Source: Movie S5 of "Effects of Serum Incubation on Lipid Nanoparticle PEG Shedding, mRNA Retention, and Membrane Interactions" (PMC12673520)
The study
The authors tether single lipid nanoparticles (LNPs) carrying mRNA to an anionic supported lipid bilayer, a simple cell-free mimic of the late endosomal membrane, in a microfluidic channel. They compare pristine LNPs with LNPs preincubated in 10% fetal bovine serum.

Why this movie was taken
It most likely shows the pristine (no serum) condition while the liquid is exchanged for increasingly acidic buffers, pH 7.4, 6.5, 6.0, 5.75, 5.5 and 5.0, imitating endosomal acidification. TIRF microscopy, room temperature. Two panels, shown side by side: left, Rhod-DOPE (a labelled lipid in the LNP); right, Cy5-mRNA (labelled cargo). Each bright spot is taken as an LNP. The bilayer's own dye is not shown. The clock (top left) runs from 0 to 1008 s over 91 frames, about 11 s apart on average; the current pH is printed at bottom left. Scale bar 20 µm.

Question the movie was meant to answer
Does lowering the pH change the lipid and mRNA signals of individual tethered LNPs, and if so, at which pH and how?

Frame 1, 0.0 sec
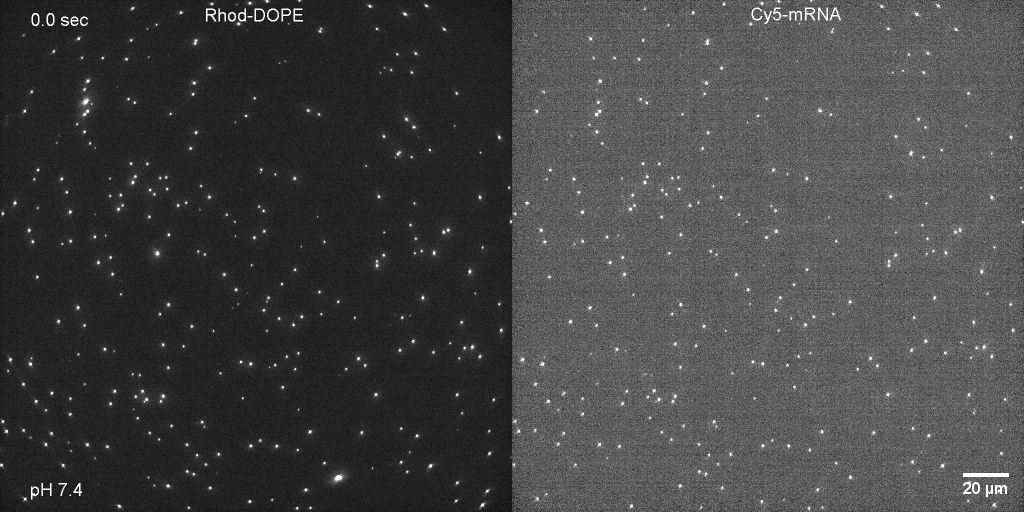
The system is a population of mRNA lipid nanoparticles, each tethered to a flat anionic bilayer that stands in for the late endosomal membrane without any cell machinery. In such particles, known from other work, ionizable lipid is mostly neutral at pH 7.4 and packs with mRNA in the core, beneath a shell of helper lipid, cholesterol and PEG-lipid. Acidification protonates the ionizable lipid; its positive charge should draw it toward the anionic lipids, disturb packing and favour fusion, which could let lipid drain into the bilayer and mRNA escape. Stepping the pH down to 5.0 tests whether and when this happens, with Rhod-DOPE reporting the particle's lipid and Cy5-mRNA its cargo.

At pH 7.4 the particles look intact and loaded: they sit as compact, separate points, most Rhod-DOPE spots have a Cy5-mRNA partner at the same place, and no lipid halo spreads into the surrounding membrane. Particles differ in brightness, probably reflecting differences in size, dye content or small clusters. A few of the brightest lipid spots have weak or no obvious mRNA signal, so they may be cargo-poor particles or lipid aggregates. One frame cannot show whether the particles are mobile or stable; it sets the baseline for both signals.

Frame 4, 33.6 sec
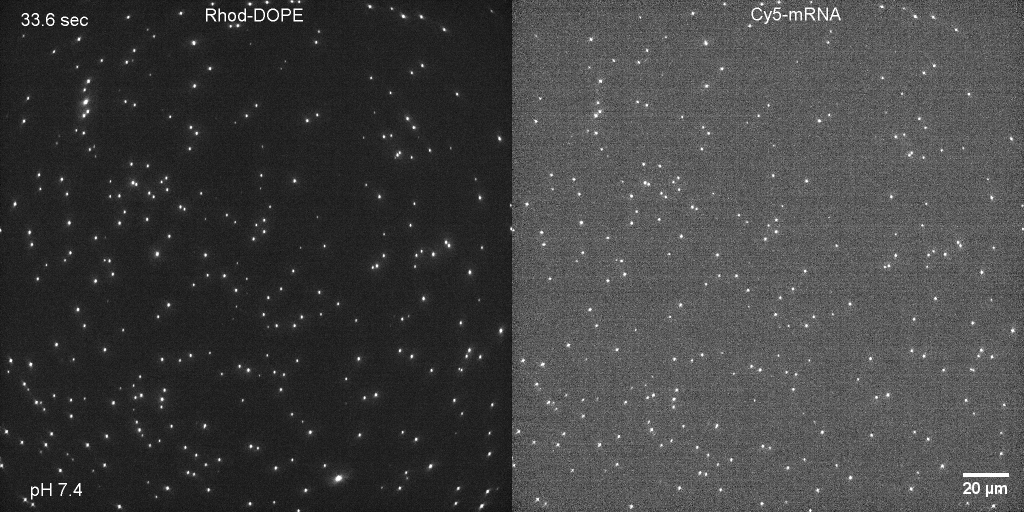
The particles remain intact at pH 7.4, but many are mobile: their tethers anchor them to lipids that can slide within a fluid bilayer. Numerous LNPs travel in roughly the same direction, some covering about 10 µm in 34 s in fairly even steps, while others, including several of the brightest lipid spots, stay in place. Such shared, directed movement fits liquid flow dragging particles along the membrane better than free diffusion, which would scatter them in all directions. The stationary ones are probably held by several tethers, bilayer defects or contact with the glass.

The Cy5-mRNA spots shift with their Rhod-DOPE partners, so cargo and lipid travel together. Neither signal shows a general loss, and no lipid halo forms in the surrounding bilayer, so there is no sign of fusion or release. A spot leaving its place therefore cannot by itself be read as a particle unloading; it may simply have moved on.

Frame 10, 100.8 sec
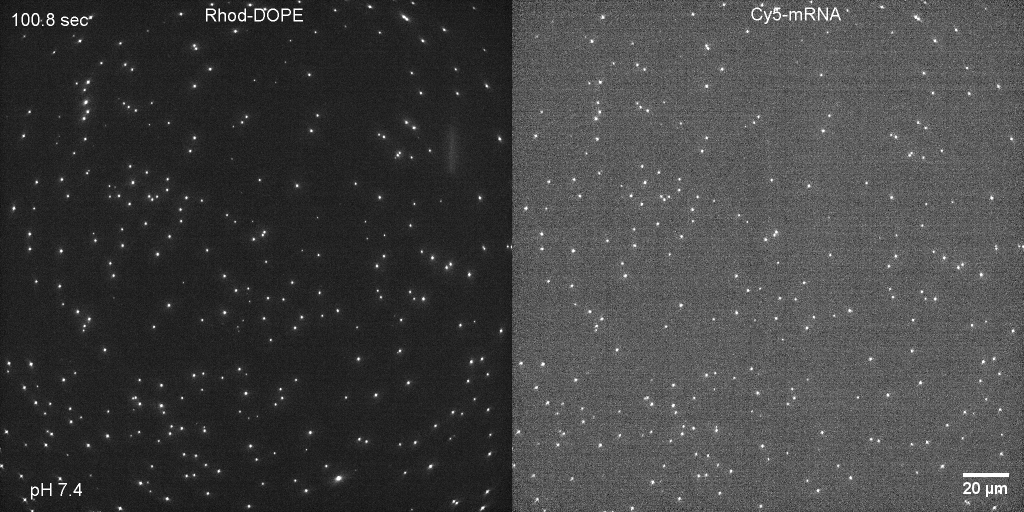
The tethered LNPs still behave as intact, loaded particles at pH 7.4. The mobile ones keep sliding the same way at a nearly constant pace, roughly 0.2 µm/s for one followed over 67 s, past neighbours that stay put. Such steady drift strengthens the case for flow dragging tethers through a fluid bilayer. Cy5-mRNA still travels with Rhod-DOPE, and neither signal falls across the population.

A faint Rhod-DOPE streak about 20 µm long, lying along the drift direction, appears only at the end and has no visible mRNA partner. It is probably untethered lipid material swept past in the liquid during the exposure; lipid spreading after fusion should instead form a rounded halo around a particle.

One bright, stationary, lipid-rich particle, with an mRNA signal of ordinary strength, changes while its neighbours hold steady. Its Rhod-DOPE peak falls by about a fifth, its surrounding glow shrinks to roughly a third, and its mRNA dims by about a fifth. It may be shedding loosely held lipid or bleaching, so slow lipid loss can occur before acidification.

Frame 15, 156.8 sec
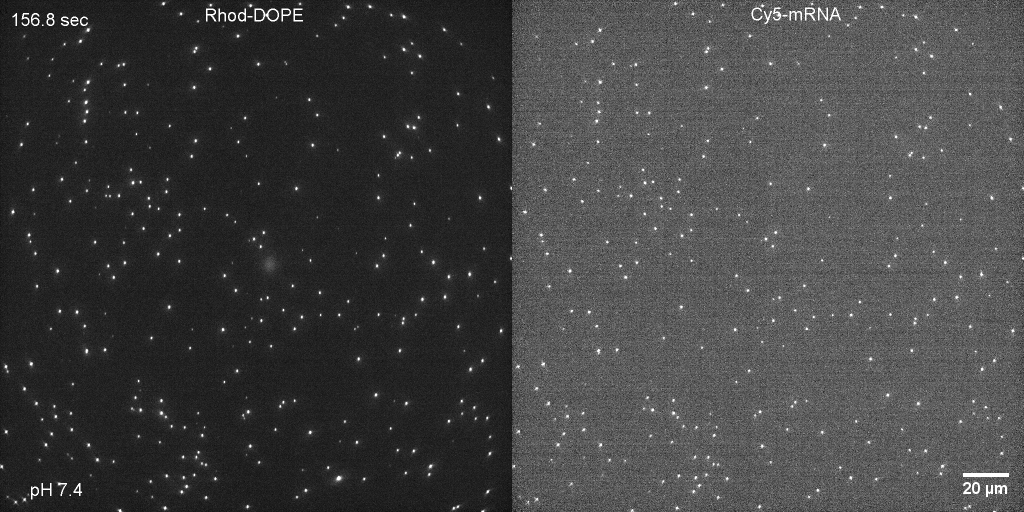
The tethered LNPs are still intact and loaded at pH 7.4. Mobile particles keep sliding along the bilayer in the same direction, two of them averaging roughly 0.2 µm/s, while anchored neighbours stay put. This rearranges small clusters, but Cy5-mRNA still moves with Rhod-DOPE and neither signal shows a population-wide loss.

The one new event is a faint, rounded patch of Rhod-DOPE about 6 µm across, present only at 156.8 s. It resembles lipid spreading into the bilayer after fusion, but no bright LNP sat at that spot beforehand and it has no visible mRNA partner. More likely it is untethered lipid material floating just above the membrane and out of focus. My earlier shape test was therefore too simple: a round halo alone does not prove fusion. Lipid spreading in the bilayer should start from a particle, then widen and fade over the following frames, whereas floating material should simply vanish or move on.

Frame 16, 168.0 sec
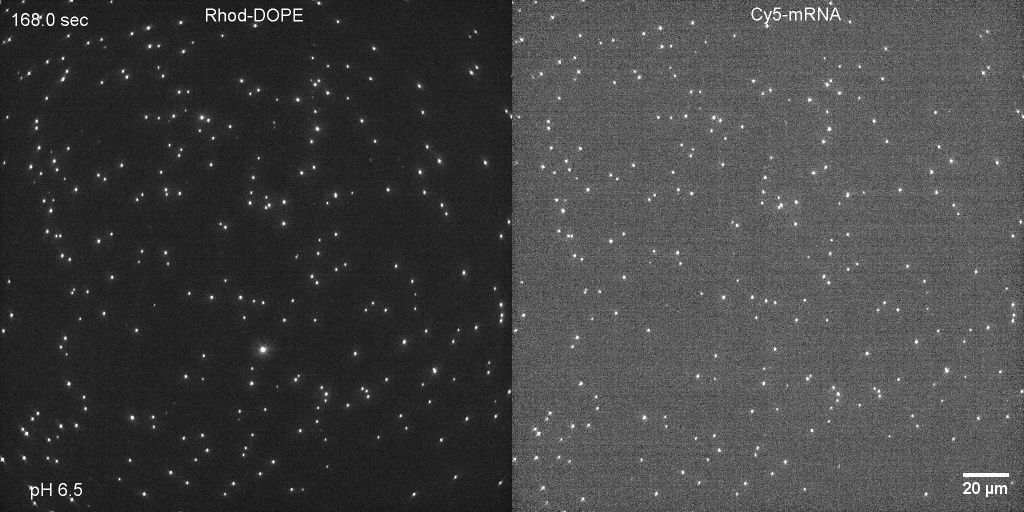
The LNPs at pH 6.5 still look intact and loaded. They remain compact points at a similar density and brightness, Cy5-mRNA still sits with Rhod-DOPE in nearly all of them, and no lipid spreads into the bilayer around them. LNP ionizable lipids often have an apparent pKa around 6 to 7, so some of it is probably already protonated, but evidently not enough to cause visible fusion or mRNA escape.

The particles cannot be matched with those at pH 7.4. Even the anchored ones are no longer in place, whereas the earlier drift would have carried mobile LNPs only about 2 µm in 11 s. Most likely the field moved or was changed during buffer exchange, perhaps with a pause the clock omits, though strong flow may also have displaced particles.

The step therefore supports only a population comparison. The brightest lipid particle, now haloed, has an mRNA partner but no visible history, so its glow is not evidence of fusion; nor can the earlier round patch be followed.

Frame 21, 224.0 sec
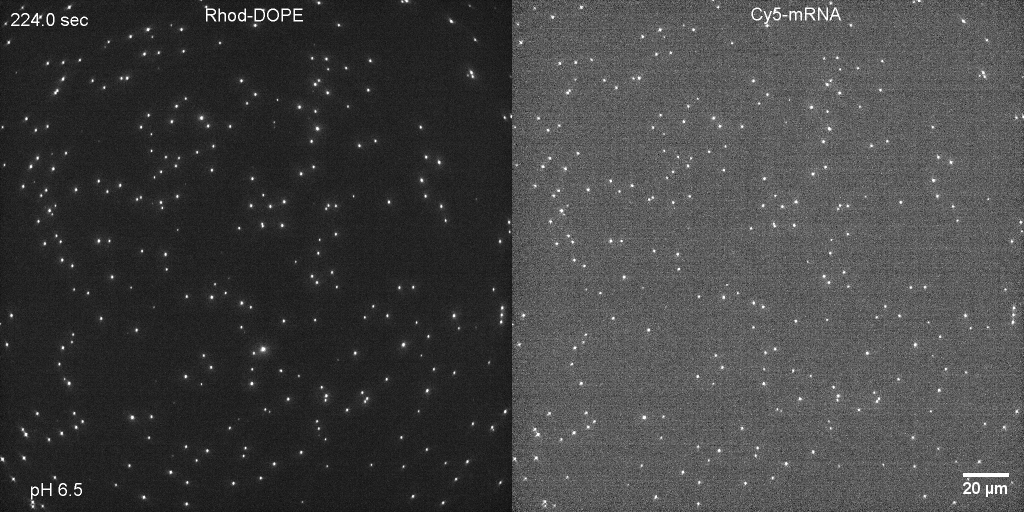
One anchored LNP has probably fused with the bilayer at pH 6.5. It stays compact and in place until 201.6 s; at 212.8 s a faint, rounded Rhod-DOPE patch about 5 µm wide surrounds the same site, and by 224 s the patch is gone, leaving only a very faint lipid point. This order, from particle to spreading lipid to near nothing, is what I proposed as the test for fusion, and free diffusion in a fluid bilayer could thin out the lipid within one 11 s gap.

The cargo does not leave with it. A compact Cy5-mRNA point stays at the site, falling to about 80% of its former strength at 212.8 s and to roughly 60% at 224 s. That rules out simple detachment of the whole particle and suggests that much of the mRNA stays bound to residual ionizable lipid or to the membrane. At pH 6.5 fusion can therefore happen, but it is rare.

Most LNPs remain loaded, either anchored or drifting together at up to about 0.16 µm/s. One bright spot merely separates into two overlapping particles. The haloed particle dims without its halo widening, which suggests bleaching or slow lipid shedding rather than fusion.

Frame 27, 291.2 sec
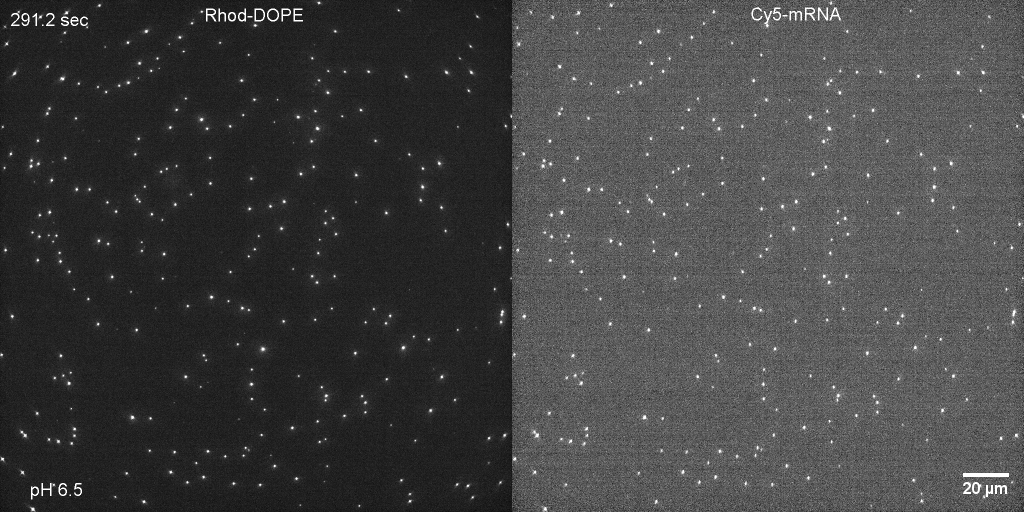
Three more LNPs have probably fused with the bilayer at pH 6.5, and they treat their cargo differently. Two lose nearly all their Rhod-DOPE between frames, at 257.6 s and 268.8 s, the second within a weak lipid haze. Each leaves a very faint lipid point and a compact Cy5-mRNA point at about two thirds of its former strength, still there at 291.2 s. The particle has not detached; its lipid has entered the membrane while much of the mRNA stays behind, probably held by residual charged lipid.

The third is compact, creeping only slightly, until 280 s. At 291.2 s a faint, rounded lipid patch roughly 8 µm wide lies at its last position while neighbours remain sharp, and its previously clear mRNA point is reduced to near background. Here the cargo has left, or spread too thinly to see.

These losses involve only a percent or two of the population. Partial protonation probably strengthens attraction to the anionic bilayer enough for a few particles. Most LNPs still carry both labels, anchored or drifting together at about 0.1–0.2 µm/s. The haloed particle keeps dimming without spreading, as bleaching or slow lipid shedding would predict.

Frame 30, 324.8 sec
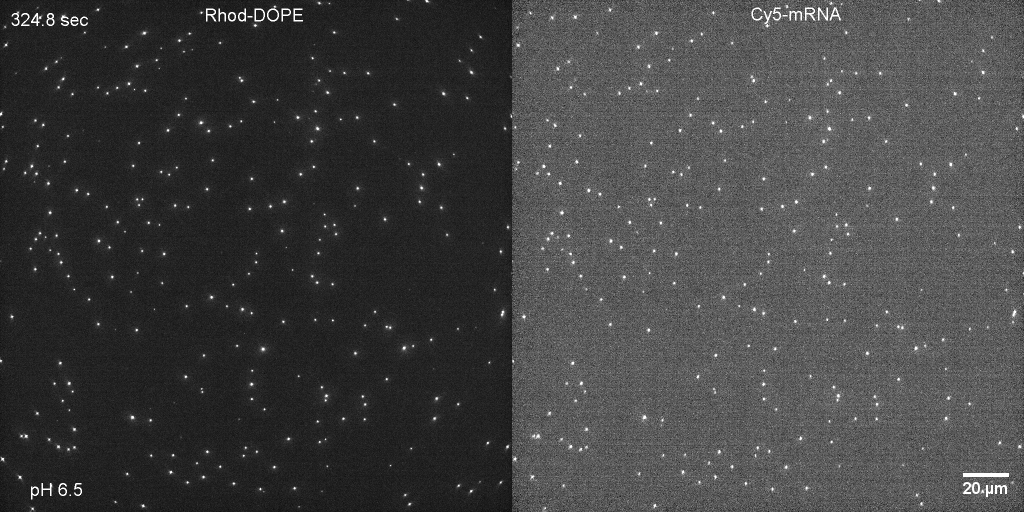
The probable fusion product has dispersed: the Rhod-DOPE patch left at 291.2 s is gone by 302.4 s, no compact particle returns there, and three LNPs just beside it stay sharp. A fluid bilayer could dilute that lipid below detection within 11 s if its diffusion is around 1–2 µm²/s, as is common in supported membranes. My prediction of fading was a weak test, though, because floating lipid would vanish too; the lost particle is the stronger evidence. No discrete Cy5-mRNA spot remains at the site, so the cargo's fate stays unresolved.

The other LNPs remain loaded, and I see no new particle-to-patch event. One dim mobile LNP moves at roughly 0.4 µm/s, faster than those measured earlier, overlaps an anchored neighbour at 302.4 s and then continues past it. The pair's brief merging is therefore passage, not particle–particle fusion. Others move at about 0.1 µm/s, a spread that probably reflects particle size and tether number. At pH 6.5, fusion remains rare.

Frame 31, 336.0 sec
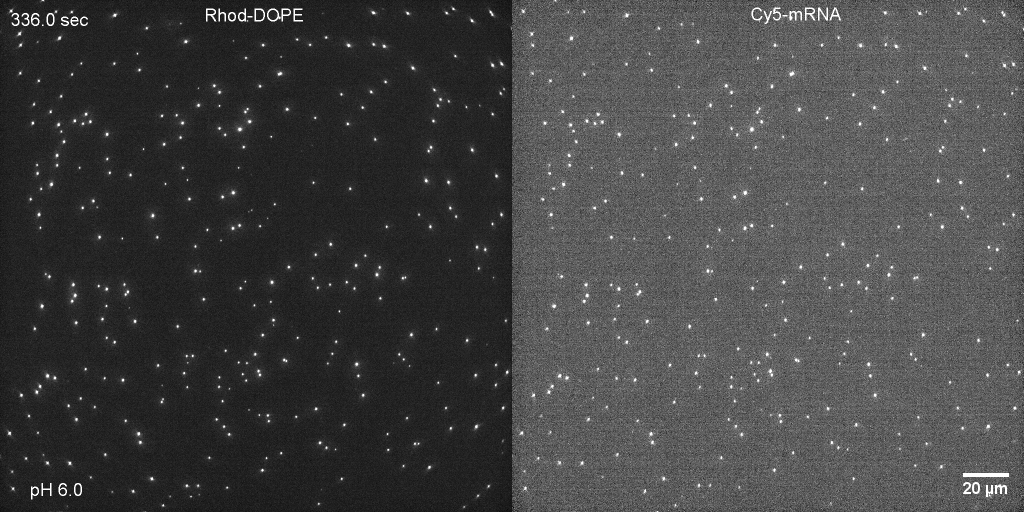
The LNPs at pH 6.0 still look intact and loaded: they remain compact Rhod-DOPE points at a density and brightness broadly similar to pH 6.5, nearly all of the brighter ones keep a Cy5-mRNA partner, and no lipid patch spreads into the bilayer around them. More of the ionizable lipid is probably protonated now: in similar LNPs a dye-binding assay put the midpoint near pH 6.6, with about 80% of the accessible lipid charged at pH 6.0 [PMC11363135]. Yet this has caused no obvious mass fusion or cargo loss by the first frame at this pH.

The field of view has moved about 190 µm along the channel, against the direction of drift. Only a narrow strip, roughly an eighth of the field, is shared with pH 6.5. In it 12 of 13 particles reappear in the same arrangement, so the exchange of buffer did not strip or fuse them. The rest of the population is new, and fates there can be read only from particles tracked within this pH.

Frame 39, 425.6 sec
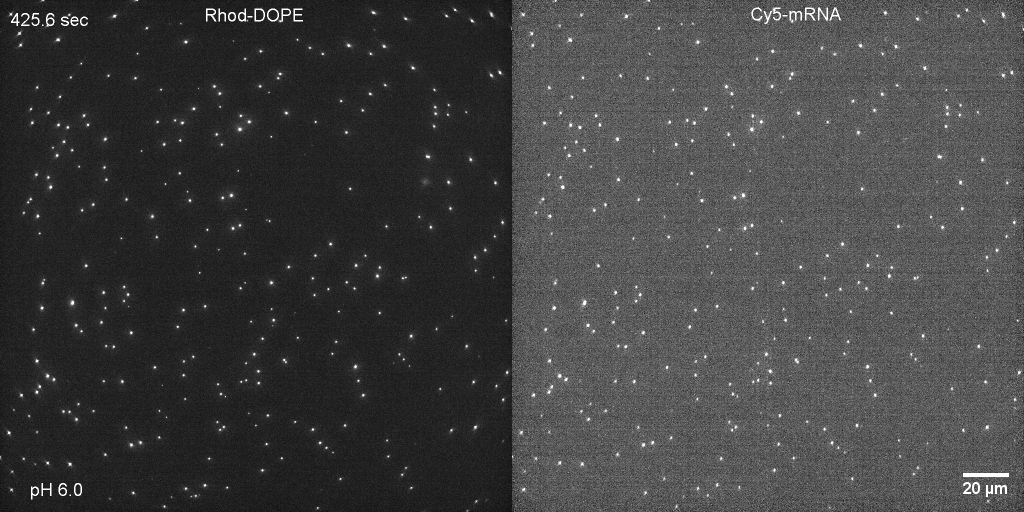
Fusion becomes clearer at pH 6.0: about nine LNPs lose their Rhod-DOPE between 381 and 426 s, four of them together at 414.4 s. Two of those four are caught with rounded lipid patches, one bright and one faint. A lipid patch of this size is only a second or two old if it spreads at the 2.6 µm²/s measured for such fusions elsewhere [PMC11363135], so frames 11 s apart should miss most of them. A loss without a patch is therefore weak evidence for detachment, though detachment remains possible.

Cargo behaves in two ways. Most of these particles soon lose their Cy5-mRNA spot too, but one that fades to a faint lipid point keeps about half its mRNA. Another bright, anchored particle goes slowly: both signals dim at 414.4 s, and at 425.6 s a fuzzy patch about 3–4 µm wide holds a mRNA point at a third of its former strength.

Most LNPs stay loaded, and drift is dying away. By this stage only about one in seven moves faster than 0.03 µm/s, against roughly half at pH 6.5. More protonated lipid probably binds the particles to the bilayer at several points, although weaker flow would look the same.

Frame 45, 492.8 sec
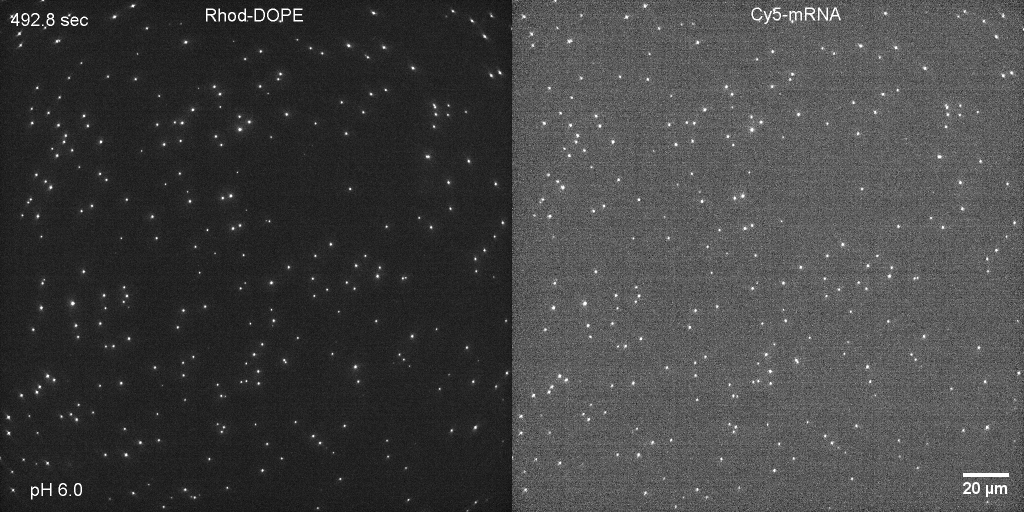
Fusion-like losses continue at pH 6.0, and most of them now leave cargo behind. At 448 s one anchored LNP loses both signals at once. At 459, 470 and 482 s three others lose nearly all their Rhod-DOPE in one interval, yet each keeps a faint lipid point with a Cy5-mRNA point at roughly half to two thirds of its former strength. A remnant that stays in place cannot be a detached particle, so lipid has probably passed into the bilayer while charged residual lipid holds part of the mRNA.

The slowly fusing particle shows the same sequence. Its lipid patch stays at the site, fading and widening from about 3 to 6 µm by 470 s, and is gone by 492.8 s. Its dim mRNA point lasts until 459 s and then vanishes. This spreading is far slower than the 1–2 µm²/s I assumed, so lipid is probably draining gradually from a remnant.

Drift has nearly ceased: by the end only about 7% of particles exceed 0.03 µm/s, although one slides about 7 µm to rest beside an anchored neighbour. Over this pH about 5% of the LNPs have lost their lipid, so susceptibility differs strongly between particles.

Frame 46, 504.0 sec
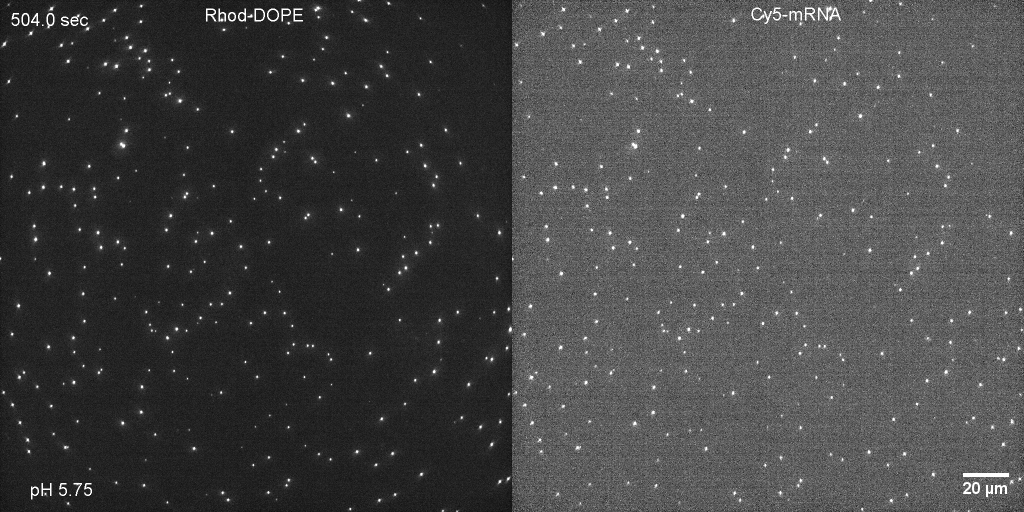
The LNPs that have reached pH 5.75 still look intact and loaded. They remain compact Rhod-DOPE points, nearly all of the brighter ones have a Cy5-mRNA partner, and no broad lipid patch lies in the bilayer between them. Further protonation of the ionizable lipid has therefore not caused mass fusion or cargo loss by this first frame, although the new buffer may only just have arrived and a response could lag.

The view has moved again, about 180 µm against the earlier drift, but a strip of roughly a fifth of the field is shared with pH 6.0. All 28 particles in that strip reappear in the same arrangement. This step itself therefore costs none of them, and it shows that they are now firmly held in place. The other particles have no visible history, though their density matches that of the strip, so unwatched areas seem to have lost about as few as watched ones. The brightest site is two touching particles with a glow and mRNA signal; without a history, it is no evidence of fusion. The faintest lipid points could be small particles or remnants.

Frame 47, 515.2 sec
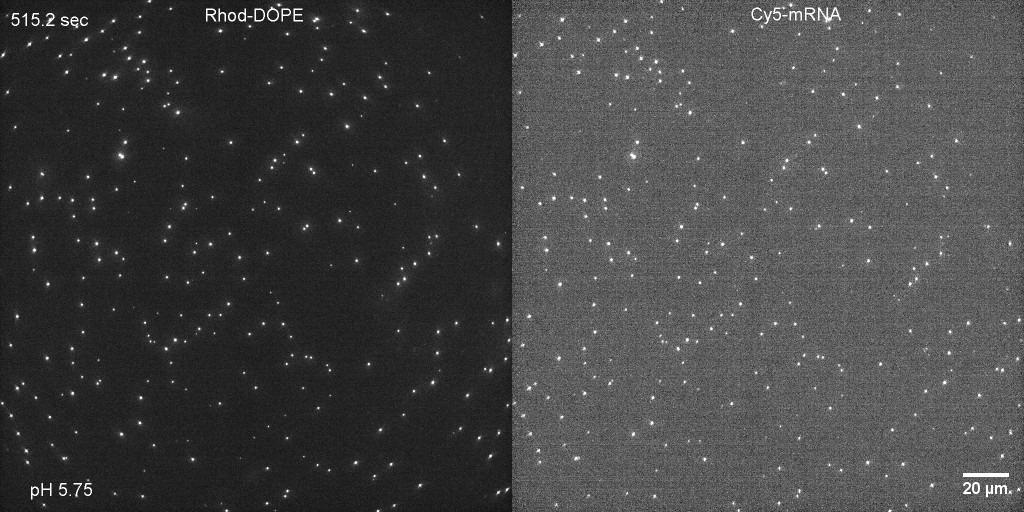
Several LNPs destabilize within about 11 s at pH 5.75, so the lag I allowed for after this step now looks short. All particles, anchored ones included, shift together by about 5 µm with their spacing kept. That is a movement of the field rather than of the bilayer, and it lets individual particles be matched.

After allowing for it, at least eight of roughly 230 LNPs have lost nearly all their Rhod-DOPE. One of them, previously bright, now sits in a faint, broad glow, as if its lipid were draining into the membrane; another, beside a sharp neighbour, has fallen to a faint point. Their cargo is mostly lost too: two keep almost no Cy5-mRNA signal, while four retain a point at about a third to a half of its former strength. The remaining two had little mRNA to begin with. These losses are too abrupt for bleaching, and where an mRNA point remains at the site the particle has not simply detached. Fusion following stronger ionizable-lipid protonation is the best explanation.

Eight changes in one interval is a faster response than at any time at pH 6.0, although the great majority of LNPs remain compact and loaded.

